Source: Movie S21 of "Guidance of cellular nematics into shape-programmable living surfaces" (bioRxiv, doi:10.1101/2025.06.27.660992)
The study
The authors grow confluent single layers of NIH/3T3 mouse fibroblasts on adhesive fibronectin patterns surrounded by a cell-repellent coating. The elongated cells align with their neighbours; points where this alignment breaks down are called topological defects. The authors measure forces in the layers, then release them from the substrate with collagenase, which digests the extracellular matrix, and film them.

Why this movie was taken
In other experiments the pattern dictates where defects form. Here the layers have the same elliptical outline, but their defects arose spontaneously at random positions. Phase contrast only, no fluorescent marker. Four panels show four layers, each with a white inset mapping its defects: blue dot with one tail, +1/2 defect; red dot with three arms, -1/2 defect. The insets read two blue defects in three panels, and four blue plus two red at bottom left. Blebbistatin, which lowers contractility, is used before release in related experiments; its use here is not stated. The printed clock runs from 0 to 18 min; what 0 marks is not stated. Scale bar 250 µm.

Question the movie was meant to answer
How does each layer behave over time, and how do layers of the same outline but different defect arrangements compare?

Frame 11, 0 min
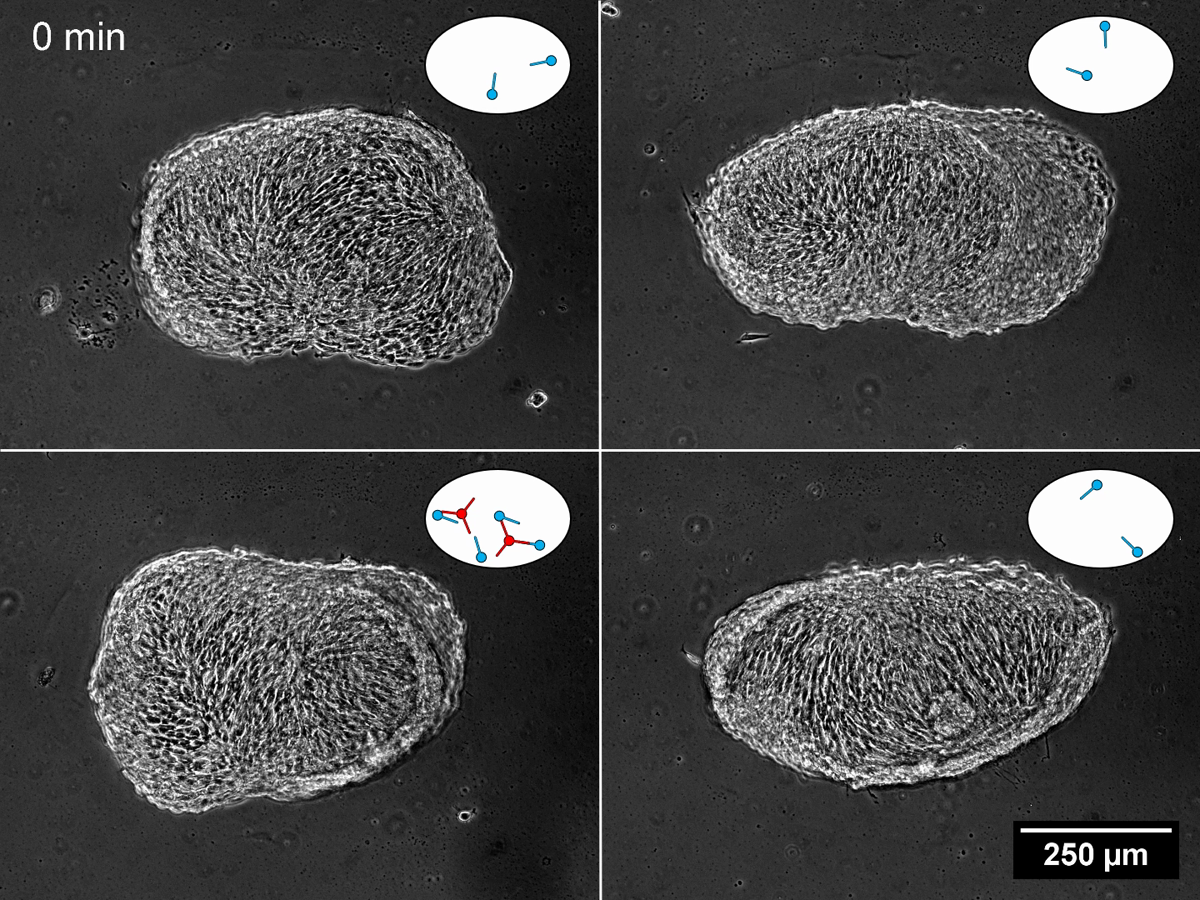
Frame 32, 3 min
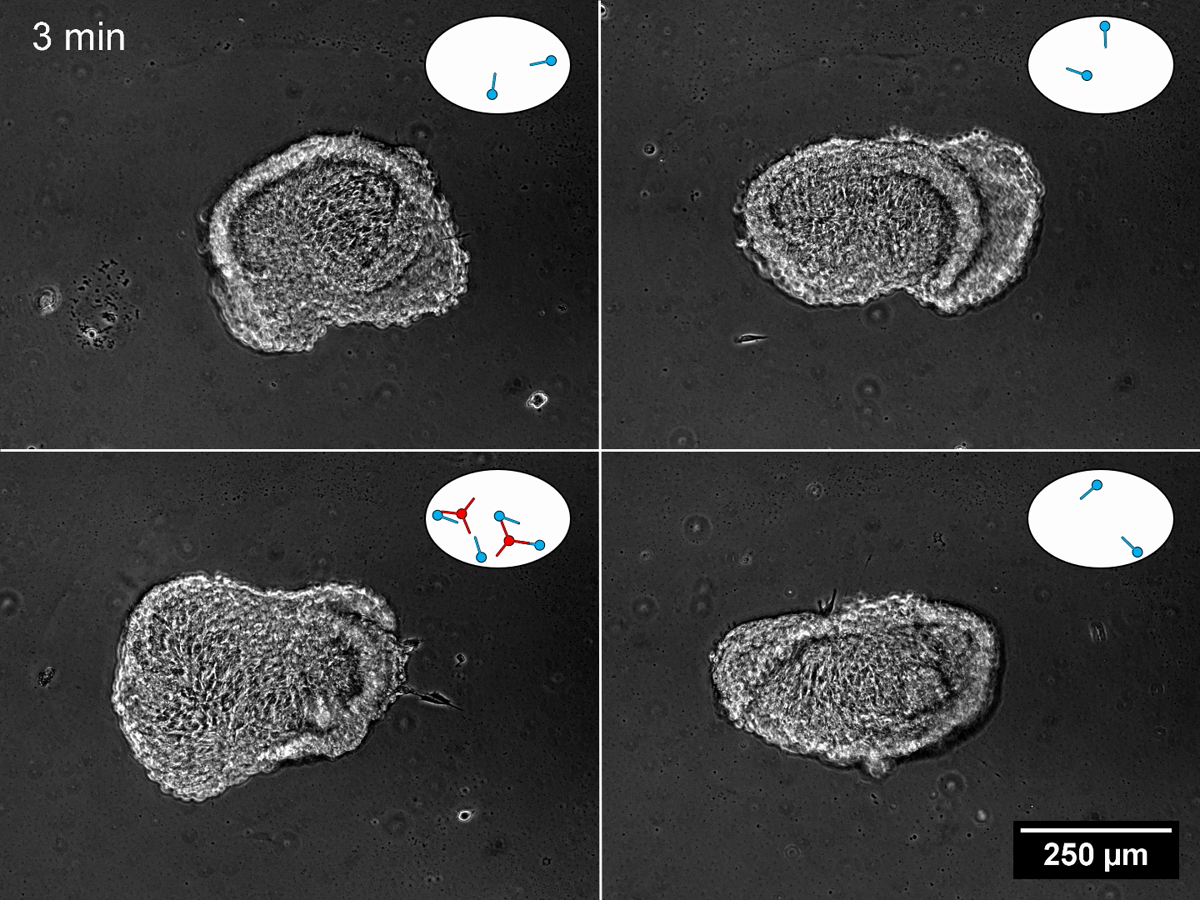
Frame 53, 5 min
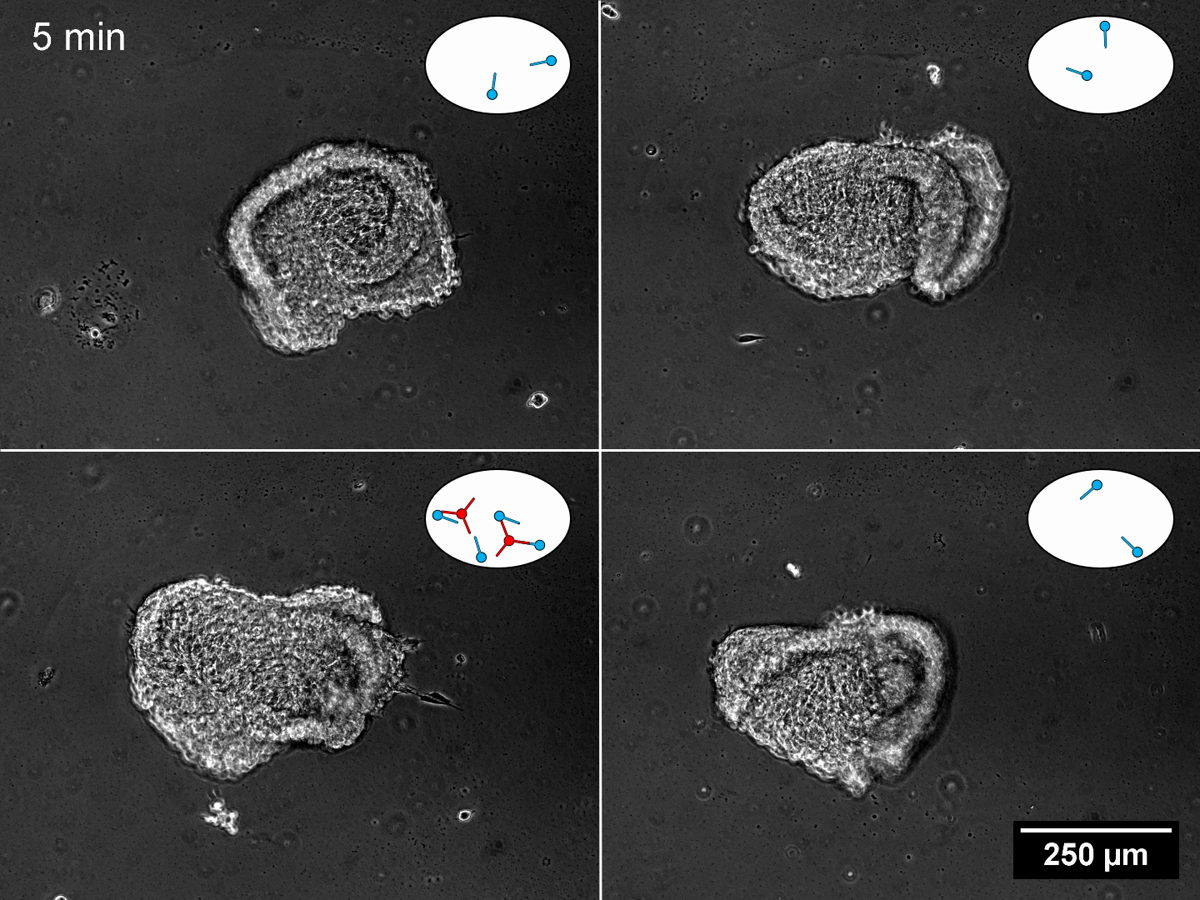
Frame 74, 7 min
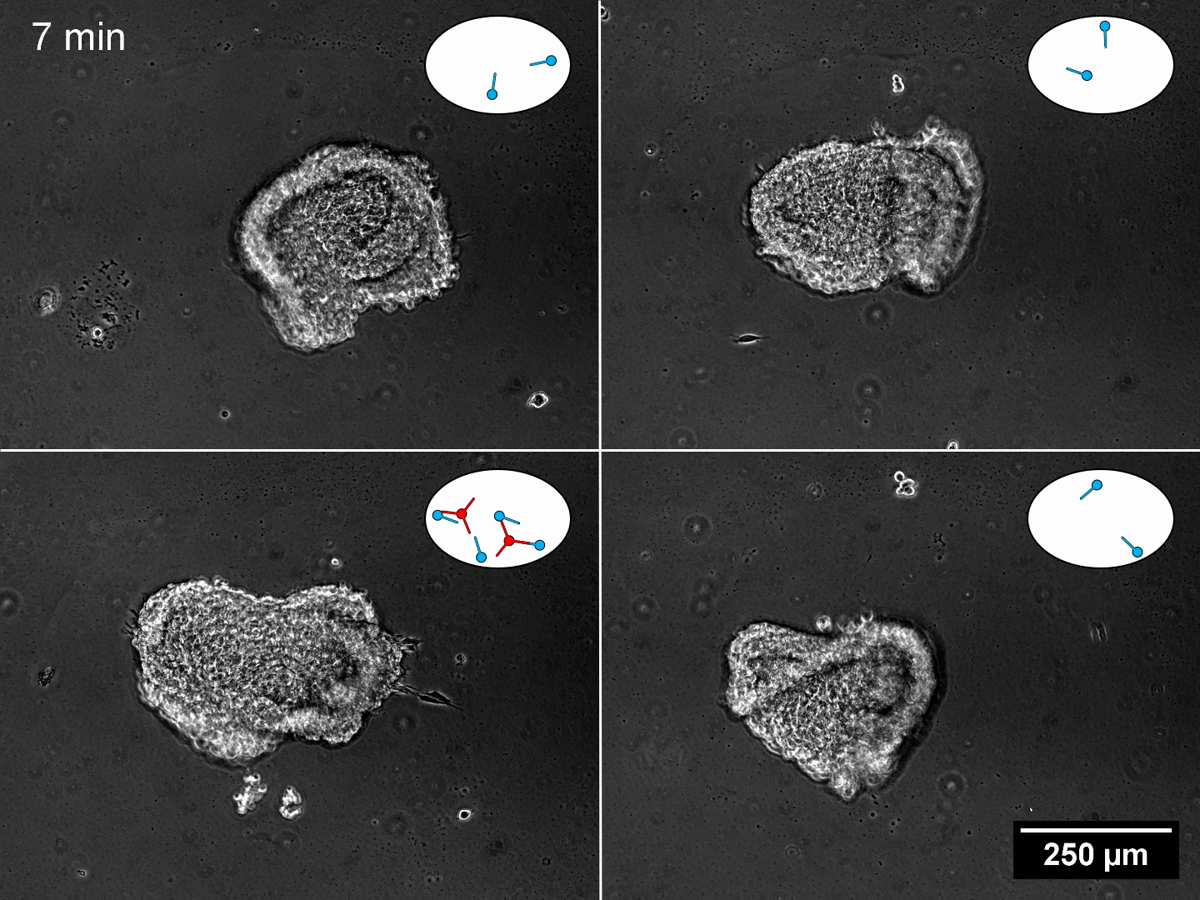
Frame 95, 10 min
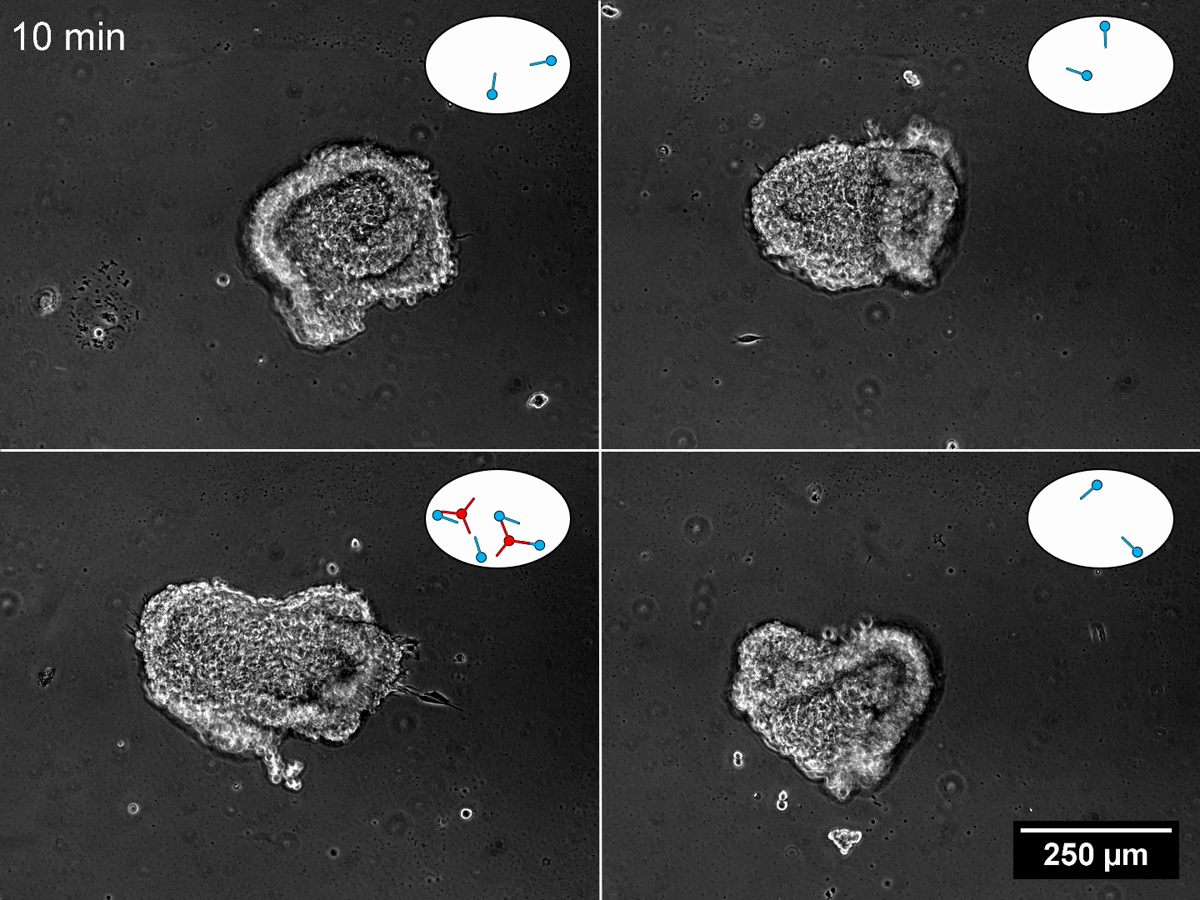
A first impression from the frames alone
The fold appears during the fast recoil, long before it closes. Seen: a faint arc separates one end from the body by about frame 10, while the sheet is still losing area. This arc sharpens and the crescent beyond it is progressively hidden until about 12 min. Inference: fold position is set within the first minute, and later minutes only execute it. The hinge could be imposed by the arched cells at the head of the central +1/2 defect, by a boundary between released and still-attached regions, or by a height step. Early placement with slow closure separates pattern selection from folding and is not explained by the background.

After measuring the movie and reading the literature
Early fold line later sweeps through the tissue
In one released sheet of fibroblasts an arched line does appear within about a minute, while the sheet is still shrinking fast, but the inner edge seen at the end lies over different cells, because it moved past about 200 micrometres of nearly stationary tissue over the following minutes.

When this sheet (top right) is released it shrinks quickly. The first reader saw a faint arc by frame 10 and inferred that the fold's position was fixed within a minute, later minutes only closing it. The observation holds. Frames 8-10 are one repeated image with a faint arc; the line is clear from frame 11, when 40-54% of the eventual area loss is complete. The crescent beyond it is hidden, mostly by about 10 min.

What cannot be settled is depth: lifting and the true crease are not imaged.

By frames 17-20 the arc has resolved into two edges. The outer stays near its tissue at first and appears to become the final right outline. The inner, which crosses the final lobe, moves from x=374 at frame 17 to 250 at frame 137, while the tissue ahead is almost still and loses its texture at the edge. Tissue beside the edge at frame 116 lay 132-139 px from it at frame 17 in 5 of 5 row bands of this one sheet, so the edge passed about 200 µm of tissue. This meets the reader's refutation criterion for the inner line, though not necessarily for the outer.

The behaviour is not general: 1 of 2 tracked sheets in this movie shows it. In the bottom-left sheet a line keeps its tissue to within about 4 px from frame 14 to 95, which validates the method and is a case of early placement. In Movie 11, 1 of 1 tested, a chord-like line also advances past tissue (line read by eye). Early rings or arcs occur in 5 of 5 other movies opened, by eye, so early onset is usual here.

My favoured cause, inferred at about 0.6, is a lifting wall whose foot advances into the floor. The lobe blurs, and in Movie 9 nuclei at the glass plane vanish from the rim as a ring forms. Lobe tissue typically moves at half the edge's speed, but this measurement is scattered, with some points as fast as the edge. A sliding flap (about 0.25) remains possible; its crease, the outer edge, could have been set early.

The paper reports contraction, then buckling and folding, with one sentence on Movie S21; Fig. 5 shows related sheets. I found no fold-line tracking, though other figure images were not opened. A role for the central defect cannot be judged.

In short: early onset is real but expected; the claim that later minutes only execute a fixed pattern is not supported for this sheet. The contrast between two neighbours is a modest lead.

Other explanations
1. Sliding flap over a still floor, the inner edge being its border: 0.25. The crease would then be the outer edge and could have been set early, so this is the main way the first reader could still be right; I give that inference about 0.25 overall. For: the floor is simply covered; the outer edge kept nearly proportional spacing to crescent tissue in frames 20-29. Against: the edge later crossed roughly 4-7 px per interval to frame 50, and typical lobe tissue lags the inner edge.
2. Position set early with the INNER edge as a tissue-fixed hinge: below 0.05; different tissue.
3. A front between released and attached tissue causes the early arc (a question about onset, compatible with the above): about 0.15, not testable here since attachment is not imaged. For: the contrast boundary stays near x=400 in frames 8-14. Against: the outline is already retracting broadly, and tissue just left of it moves little.
4. Arched cells ahead of the central +1/2 defect set the hinge: cannot tell. The arc lies ahead of the defect head, but tracking quality on its far side falls to 0.2-0.5 in the early large steps. One sheet.
5. Drift, focus jump or splicing: about 0.02. Background marks stay put; repeated frames are accounted for.

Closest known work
Nearest: the source preprint 10.1101/2025.06.27.660992 (opened): contraction, then buckling and folding into a bowl. What is left: whether the fold line stays with its tissue.
PMC13274700, Actuation of Cell Layers in Three Dimensions (passages opened): NIH-3T3 nematic sheets detach, contract along the director and form mounds; some roll or fold, put down to liquid movement. Differs: larger peeled slabs; no fold-line tracking in the passages read.
PMC7174313, self-wrapping NIH3T3 sheet (passages opened): a released sheet folds by itself. Differs: hydrogel release; no fold kinematics in the passages read.
PMC9187723, Drosophila furrow (passages opened): buckling makes a fold that propagates. Differs: it propagates along its length in an embryo, not sideways through tissue.

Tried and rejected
Mapping the arc to the frame-1 alignment: abandoned, tracking is poor in the right end during the early large steps. Sheet-outline area in Movie 9: threshold includes background, not used. Rolling through 180 degrees: disfavoured, since tissue beyond the edge should move at about twice the edge speed; none of the tracked points did beyond the noise and most moved at about half. Two literature searches returned nothing relevant. Not run: tracking of the top-left and bottom-right lines, which kymographs show only qualitatively, and of the lines in Movies 9, 15, 17 and 19.

